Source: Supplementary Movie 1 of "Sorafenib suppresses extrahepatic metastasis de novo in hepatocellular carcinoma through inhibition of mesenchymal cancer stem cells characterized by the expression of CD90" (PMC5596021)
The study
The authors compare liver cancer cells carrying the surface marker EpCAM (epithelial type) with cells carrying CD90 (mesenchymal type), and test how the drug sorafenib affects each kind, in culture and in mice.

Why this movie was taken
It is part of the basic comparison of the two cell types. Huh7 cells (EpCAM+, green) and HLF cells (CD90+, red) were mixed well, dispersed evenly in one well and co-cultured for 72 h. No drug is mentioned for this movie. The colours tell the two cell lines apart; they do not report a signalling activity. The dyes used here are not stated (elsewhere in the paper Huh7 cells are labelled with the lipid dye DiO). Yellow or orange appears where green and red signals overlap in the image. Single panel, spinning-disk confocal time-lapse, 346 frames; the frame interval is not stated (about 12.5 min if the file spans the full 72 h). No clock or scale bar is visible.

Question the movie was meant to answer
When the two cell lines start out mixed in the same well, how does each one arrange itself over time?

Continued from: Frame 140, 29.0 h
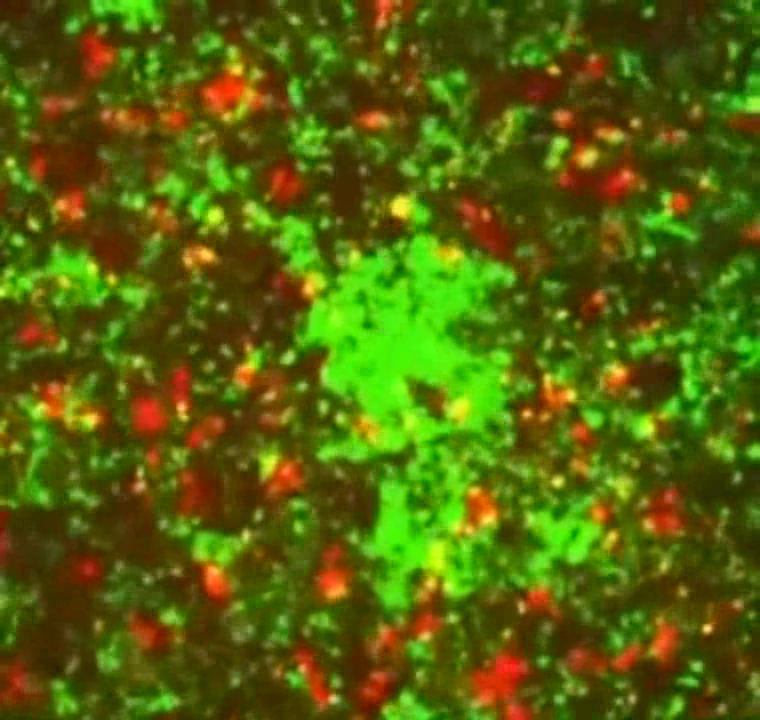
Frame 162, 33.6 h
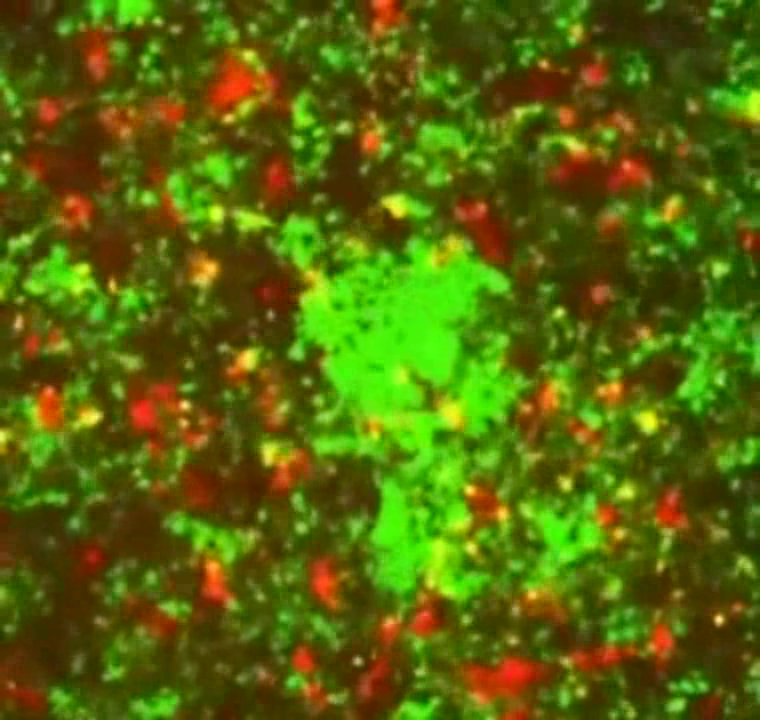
The main Huh7 island is consolidating its core, while HLF cells beside it rearrange without clearing from the mixture. The gap in its lower half enlarges until about 30.5 h, then narrows as Huh7 cells spread inward. Pores in the upper part also shrink, and the body beside the right-hand notch gains a smooth, rounded edge by 33.6 h. Spreading and tighter cell-cell contacts probably drive this, with tension smoothing the border. The lower right flank is more gapped, so consolidation is uneven, and the basal row thins even as Huh7 signal fills part of the column below.

On the upper left, an HLF cell that touched the junction spot draws back, leaving a narrow space by 33.6 h. This is local separation, but mixed spots persist around the island.

The triangular HLF patch flattens into a horizontal band from about 31.3 h and lines up with a neighbouring HLF chain. Spreading and alignment fit mesenchymal behaviour, so its lost upper arm did not mean the group was dispersing.

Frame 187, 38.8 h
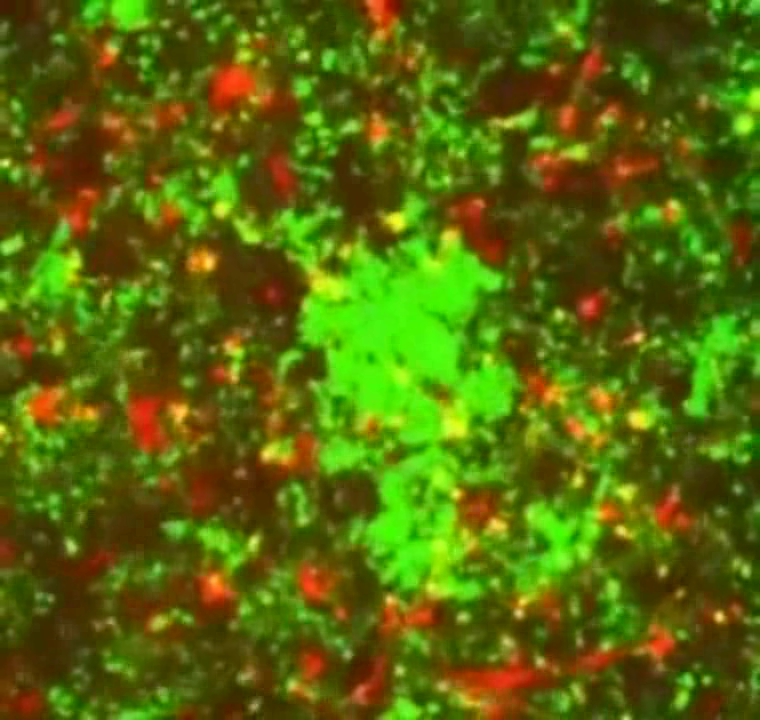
The main Huh7 island is completing the consolidation of its core, turning a pored cell mass into a nearly continuous sheet. The many small pores in its upper left close mostly between 34.4 and 36.3 h with little outward movement of the border, so cells probably spread into internal spaces and extend their mutual contacts; stacking or division could also help. The gapped lower right flank, which lagged at 33.6 h, tightens into a rounded lobe by about 38 h, and the thin basal row gathers into a compact block. Tension acting through cell-cell adhesions would explain both. Consolidation is not universal: the compact Huh7 group at the upper left loosens into a branched chain.

HLF cells follow a different course. Their horizontal band lengthens and, by 38.8 h, forms an almost continuous strand with the neighbouring chain, strengthening the case for end-to-end alignment of spreading mesenchymal cells. Mixed spots persist in the basal notches and at the upper-left junction, so the lines organise differently without fully separating.

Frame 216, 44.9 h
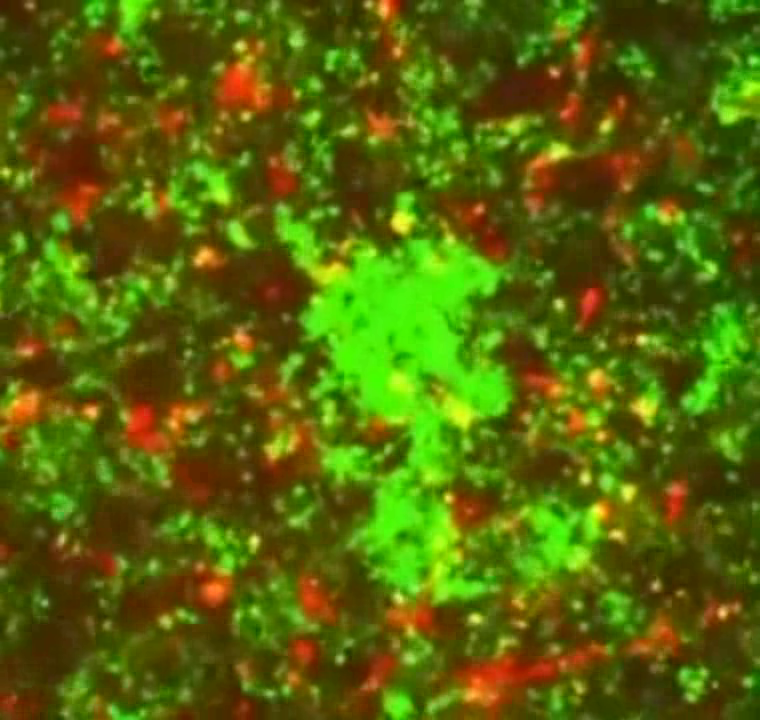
The main Huh7 island and the lower clump are now joined by a firmer bridge, which strengthens the case for lasting cohesion. The cleft between them fills by about 41.7 h, and the link then narrows into a short, continuous neck by 44.9 h while the clump below loses its pores. Spreading followed by contraction through cell-cell adhesions would produce this sequence; division or stacking could contribute. The island's core barely changes, so remodelling is now mostly peripheral. The basal block loosens again, and the upper-left chain separates into an outer piece and a strand still anchored at the mixed spot.

HLF cells keep reshaping. One beside the island's lower right flank stretches out from about 40.9 h, and another farther out gains a tapered tail by 43.8 h, as in a migrating cell. The long HLF strand thins and opens near its far end, so that alignment was only partly stable. An HLF cell still sits against the lower clump, so the borders stay shared.

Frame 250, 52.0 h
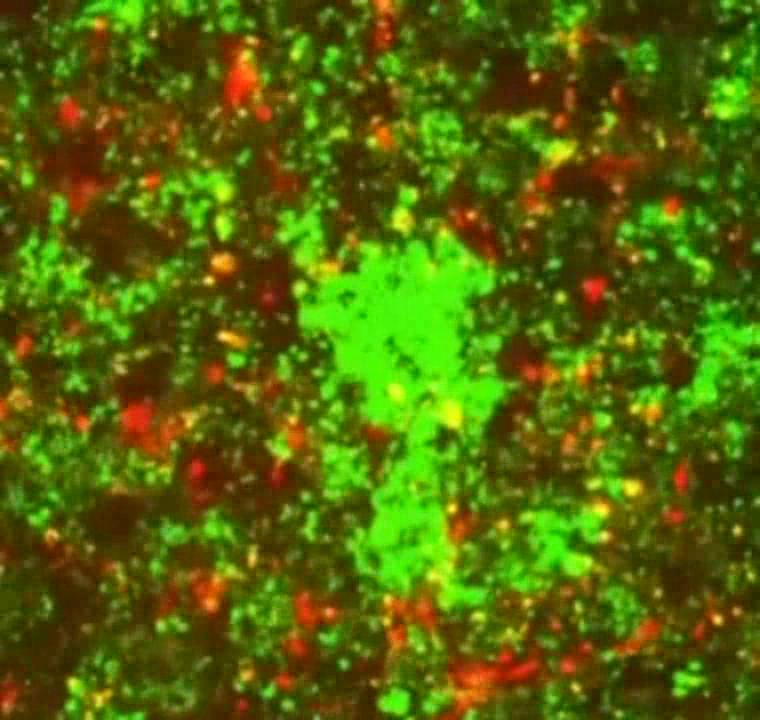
The main Huh7 island and the lower clump stay joined, but their bridge is being redistributed more than uniformly strengthened. A pinch just above the clump persists until about 48.4 h; it then fills, and by 52.0 h the lower neck broadens smoothly into the clump. Over the same time the upper end of the neck, where it meets the island's base, becomes slightly narrower. Huh7 cells moving down and spreading within the neck would explain both, though division or stacking could add to the lower part. The island's core stays stable. Its lower right lobe, rounded until about 47 h, becomes pointed by 49.7 h, which suggests local protrusion or uneven edge tension.

The HLF cell against the clump narrows from a broad triangle to an upright profile by 49.7 h but keeps its contact. The mixed spot at the island's base condenses into a rounded body and also stays. The long HLF strand separates further into pieces, a change already under way before focus sharpens at 51.8 h. That focus step makes the whole field look more speckled, so the fine graininess at 52.0 h is not evidence of cells fragmenting.

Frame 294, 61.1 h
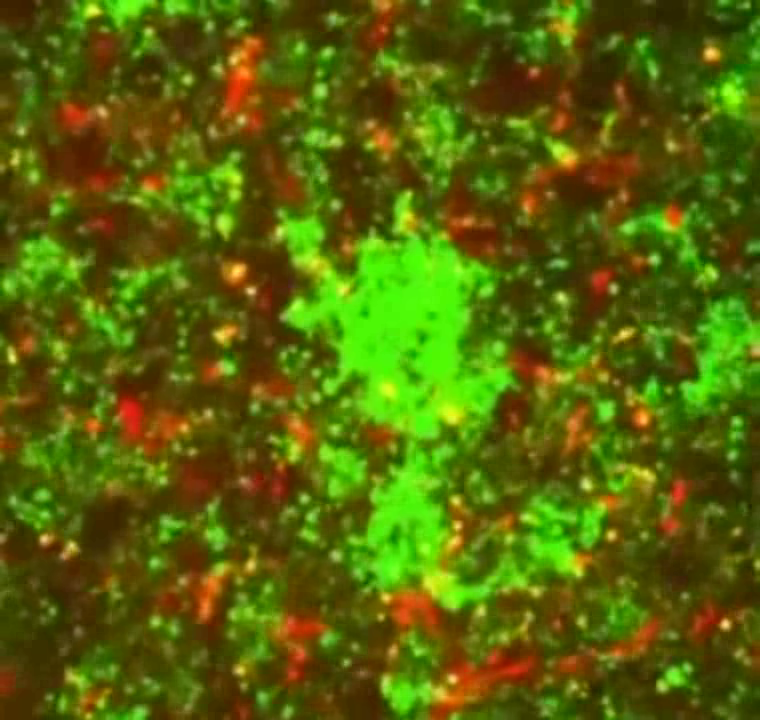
The main Huh7 island keeps its core but loses breadth at its edges, and its link to the lower clump nearly gives way. The weak point is the upper neck, right at the island's base: it thins markedly from about 56.6 h and by 59.5-61.1 h is only a faint, gapped strand, while the clump below stays broad. On the left flank, a broad shoulder draws in to a narrow, pointed arm from about 56.6 h, while the mixed spots beside it become a short chain tying the upper-left Huh7 group to the island. Contracting cells that stay anchored at a few contacts would explain both changes, though cells leaving the focal plane could also thin the signal.

The lower clump meanwhile gains a more continuous Huh7 strip toward the right-hand cluster, so links are being redistributed.

HLF cells below align into slanted, elongated streaks, and the HLF profile against the clump thins. Mixed spots within the island persist, so sorting remains incomplete.

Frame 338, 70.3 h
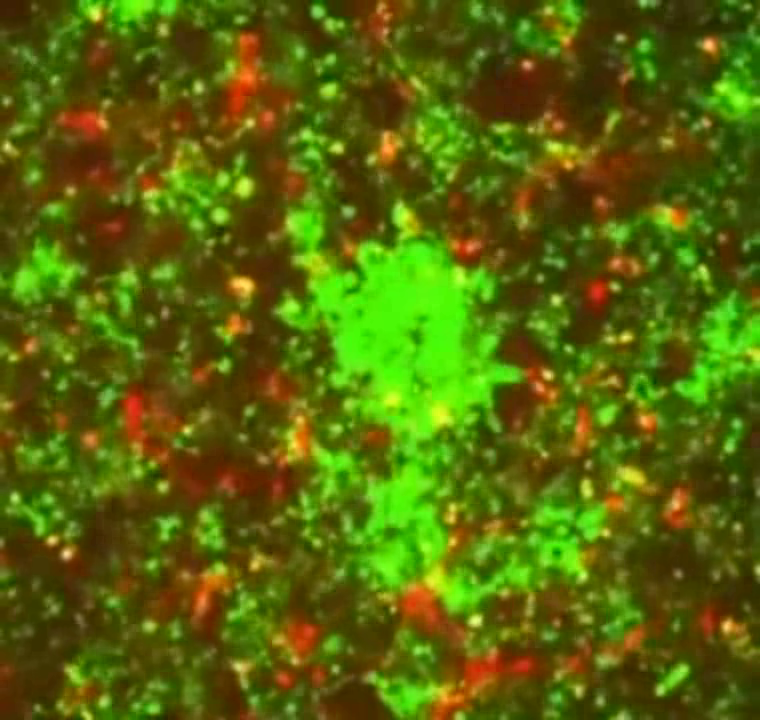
The main Huh7 island is exchanging edge attachments while its core holds. On the left flank, the pointed arm thins by 64.3 h and its tip is a separate rounded group by 65.7 h. Just above, Huh7 cells fill the shoulder and meet the mixed-spot chain, giving a broader attachment by 67.2 h. At the base, the nearly broken link to the lower clump re-forms: between 65.7 and 67 h Huh7 cells of the tapering base reach the top of the neck, though the middle of the neck stays gapped. Contraction probably broke the narrow left arm, while spreading and renewed cell-cell adhesion made the other contacts; a focus shift could account for part of this. The lower right flank draws out a sharp spike by 67.2 h that persists, either protrusion or a trailing contact left as the edge pulls in.

A diffuse HLF profile at the island's upper right condenses into a compact body by about 67 h, and the slanted HLF streak below shortens. Near the end of the co-culture, Huh7 keeps a cohesive core while HLF stays dispersed, reshaping along its borders. Mixed spots in the island's base show that separation is still incomplete.

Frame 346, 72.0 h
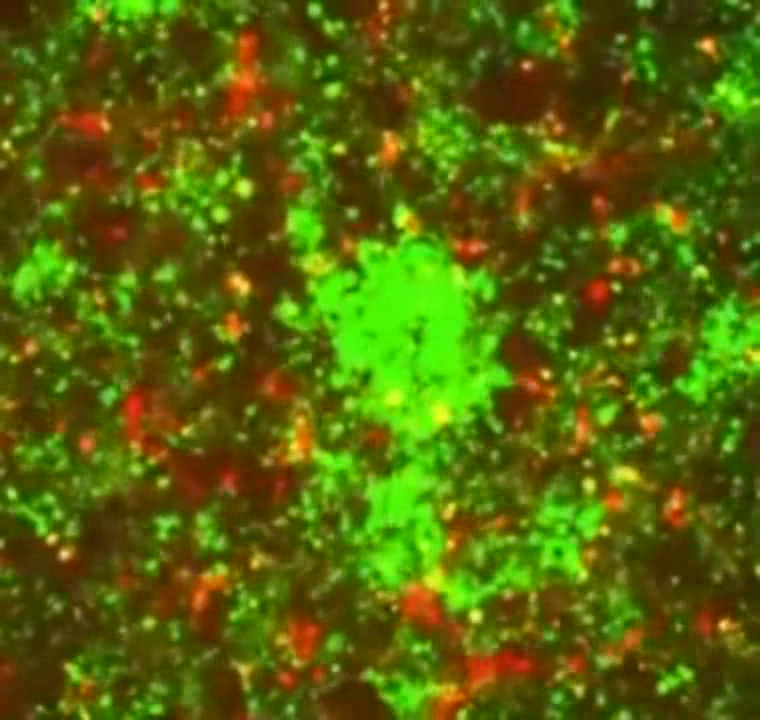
The main Huh7 island ends the co-culture with its core and base stable, and only its edges still moving. The spike on its lower right flank holds until about 71.4 h, then shortens to a blunter point by 72.0 h, so it was a temporary extension. Either a retracting protrusion or a released trailing contact would explain this. The left shoulder keeps its link to the mixed-spot chain, and the thin, gapped connection to the lower clump persists. At the lower right, a smooth, rod-like Huh7 body kinks abruptly between 71.0 and 71.2 h into a lobed but still elongated profile; contraction or a local shape change is more likely than division, since it does not separate.

HLF cells barely move and form no comparable island. Overall, Huh7 maintain and remodel cohesive islands while many remain scattered, and HLF stay dispersed or in loose strands between them. Strong Huh7 adhesion probably underlies this, but the largest clump was present from the start, and persistent mixed spots show incomplete sorting.

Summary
Huh7 cells built and kept one dominant cohesive island, while HLF cells stayed dispersed and kept changing shape and partners. At 0 h both lines were scattered and mostly compact, with one sizeable Huh7 clump already present. By about 8 h that clump had grown roughly sevenfold in area, as cells flattened and neighbouring groups joined, too fast for division to explain most of it. It gained about half as much again by 19-25 h, then held roughly that size to 72 h. Up to 39 h it also closed many pores, while its edges repeatedly extended, withdrew and recaptured cells. The bridge to the lower clump was continuous by about 45 h, nearly gave way at the island's base by 59-66 h and re-formed as a thin link near 67 h. HLF cells elongated modestly, rounded up and briefly aligned, forming a long strand near 39 h that later broke up. Movement of both lines slowed to about a quarter of its early rate. Strong Huh7 adhesion, probably through E-cadherin and actomyosin tension, with weaker HLF adhesion, would explain the contrast. HLF cells lacked E-cadherin and expressed its repressor Snail in other work (PMC2746537), but neither junctions nor forces were labelled here.

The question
The movie answers partly. Huh7 cells gather into compact islands, and HLF cells remain scattered singly, in small groups or in loose strands around and between them. The mixture at 0 h, the island at 8.1 h, its consolidated core at 38.8 h beside the HLF strand, and the stable core at 72.0 h show this best. The contrast is not absolute: many Huh7 cells stay scattered, some HLF cells cluster, and mixed spots persist. Complete sorting is not shown. Away from the main island, HLF and Huh7 signals overlap about twice as often as chance early on and nearly four times at the end, so the lines do not part. In frog embryos, differences in adhesion alone separated cells poorly without repulsion between the types (PMC5537356); weak repulsion could likewise leave this mixture unsorted. The main island also grew from a clump present at the start, in one field, so seeding and proliferation may contribute.

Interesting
First, mixed HLF-Huh7 spots last for hours at island junctions and notches, and overlap rises across the field. Bright Huh7 areas show almost no extra HLF signal, so leakage of the Huh7 dye into the HLF image is unlikely. Stacked cells, engulfment, dye transfer or stable contacts remain possible. Persistence is fairly certain, its nature unknown. Z-stacks with nuclear-targeted fluorescent proteins, plus cadherin staining, would separate these options.

Second, the main island does about two thirds of its growth by 8 h and reaches a plateau at about 19-25 h, while both lines slow down. Capture may exhaust nearby free cells, crowding or firmer substrate adhesion may slow everyone, or tension may limit spreading; dye dilution could hide new cells. I am fairly confident of the plateau and slowing, not of their cause. HLF steps are only slightly longer than Huh7 steps, so the movie does not show the strong motility difference expected of mesenchymal cells. Nuclear counts, a proliferation reporter and myosin inhibition would test these ideas.

Third, bright HLF area falls by more than a third after the first hour and the remaining signal is more diffuse, while fine Huh7 speckle spreads between cells. HLF cells may flatten and dilute their dye, and the speckle may be vesicles or debris. Confidence in the cause is low, since bleaching and focus could contribute. Membrane reporters, a viability dye and single-line controls would help.

